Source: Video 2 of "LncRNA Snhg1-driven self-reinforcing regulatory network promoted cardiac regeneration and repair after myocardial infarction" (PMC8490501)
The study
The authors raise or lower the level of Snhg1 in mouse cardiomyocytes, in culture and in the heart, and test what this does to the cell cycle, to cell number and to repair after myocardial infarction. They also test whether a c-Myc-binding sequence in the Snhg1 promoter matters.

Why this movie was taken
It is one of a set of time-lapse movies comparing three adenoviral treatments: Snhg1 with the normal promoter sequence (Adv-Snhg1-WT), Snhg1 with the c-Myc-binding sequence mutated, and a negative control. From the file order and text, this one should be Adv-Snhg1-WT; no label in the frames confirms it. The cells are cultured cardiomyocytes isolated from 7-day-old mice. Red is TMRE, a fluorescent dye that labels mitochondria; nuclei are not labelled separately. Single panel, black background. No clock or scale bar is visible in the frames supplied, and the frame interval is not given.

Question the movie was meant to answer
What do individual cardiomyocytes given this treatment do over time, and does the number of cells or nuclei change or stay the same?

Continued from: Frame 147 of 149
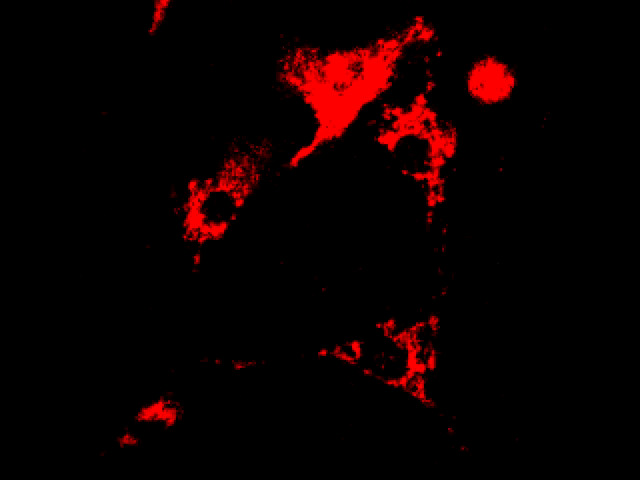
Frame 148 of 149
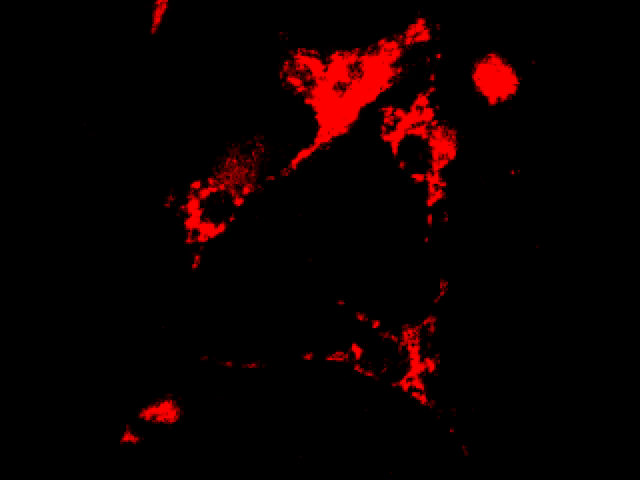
The cells only rearrange mitochondria in this single-frame step; none divides. The bead line between the upper separated cell and the lower neighbour parts in the middle: the upper cell keeps a short tail, while the farthest beads gather near the neighbour. Those beads now look more likely to be the neighbour's, in a process of its own, though no membrane is visible. The neighbour also lines up beads along its opposite flank, probably in another thin extension or along its edge.

The three-armed cell again sends mitochondrial spots from its arm toward the lower separated cell's collar, perhaps renewed contact. Mitochondria at its shoulder curl around another small gap of the kind that comes and goes. The central pair of gaps, by contrast, is back in its usual place, so it more likely marks nuclear territory, either two nuclei or one divided by a strand. Both separated cells keep one void each, and the round body becomes slightly angular without furrowing. The patchy cell's split remains the only candidate division, still unproven.

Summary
Cultured heart muscle cells take up TMRE into mitochondria according to membrane potential, so the dye shows energized mitochondria moving as cells crawl, turn and respread. Cell membranes, nuclei and sarcomeres are unlabelled. Throughout, a mitochondria-rich three-armed cell stays anchored while mitochondria-poorer cells migrate. The round cell slides out of view by frame 63 without furrowing. The slender cell drags its mitochondria around one clear void, sheds a beaded trail and leaves view between frames 16 and 82, probably through rear release under actomyosin tension. The patchy cell abruptly gains a dim flank patch (23), crawls with a nuclear-like void and a second dim zone (49–66), snaps in its rear (60), then turns while its clear zones shift and shrink (70–82). It resolves into two mitochondrial masses (82–93) that move independently (93–103), and each later surrounds one void (109–148). The small sphere is lost as a separate body against the upper one (110–112). The lower neighbour repeatedly extends and withdraws mitochondria-filled processes around one main void. Another cell moves in at the lower edge by frame 127, and a round TMRE body appears abruptly by frame 134. The anchored cell loses about a quarter to a third of its saturated TMRE area between frames 100 and 113 and only partly recovers. No widespread loss of membrane potential is seen.

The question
The movie answers partly. Most cells migrate and rearrange mitochondria without visibly dividing. One patchy body apparently becomes two: a single body at frame 82, two masses by 93, independent units by 103, and one void each by 148. Division is possible, but no rounded mitotic stage, chromosomes or cleavage furrow was seen. The flank patch and second dim zone came before the split, so a binucleate cell pulled in two, or two overlapping cells separating, is at least as reasonable. Two masses alone are weak evidence: in another movie of the set a crawling cell's mitochondria gather into two masses and then re-form one ring. In a third, one body with a single void also becomes two separating bodies, so such splits occur more than once in the set, but treatments are unlabelled. The count here also changes as cells leave (by 63, by 79), enter (127) and appear abruptly (134). Nuclear number cannot be established without a nuclear label. One field, with its treatment inferred, cannot show that Snhg1 caused this or that c-Myc binding matters.

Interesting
First, the anchored cell has dense TMRE, whereas the crawling cells have sparser mitochondria (1–148). They may be mature and immature cardiomyocytes, or the crawlers may be fibroblasts. Two small gaps hold fixed places in the anchored cell, clearest from frame 103 onward, joining and parting between images. They may be two nuclei, as expected when nuclear division uncouples from cytokinesis in the first week [PMC10296973], or one nucleus crossed by a strand. The contrast is clear; identity and nuclear number are guesses. A live cardiomyocyte lineage reporter and a nuclear dye, then troponin staining of the same cells, would test both.

Second, two dim zones precede the patchy cell's separation, without obvious rounding (49–103). It could be traction pulling apart a binucleate or overlapping pair, or cytokinesis in a spread cell. In human stem-cell-derived cardiomyocytes, binuclear cells can give mononuclear daughters [PMC8880351]. Confidence in division is low to moderate. Labelled histone, membrane and anillin, imaged at short intervals, would distinguish these.

Third, a diffuse TMRE mass accompanies the lower separated cell while its shape changes (93–148). It touches or overlaps the anchored cell's arm (126–134), then parts from it. It may be a thick lobe, a bleb or an attached neighbour. Attachment to the lower cell seems likely; its nature is uncertain. Three-dimensional membrane imaging would test continuity, and a potential-independent mitochondrial dye would separate mitochondrial content from membrane potential.

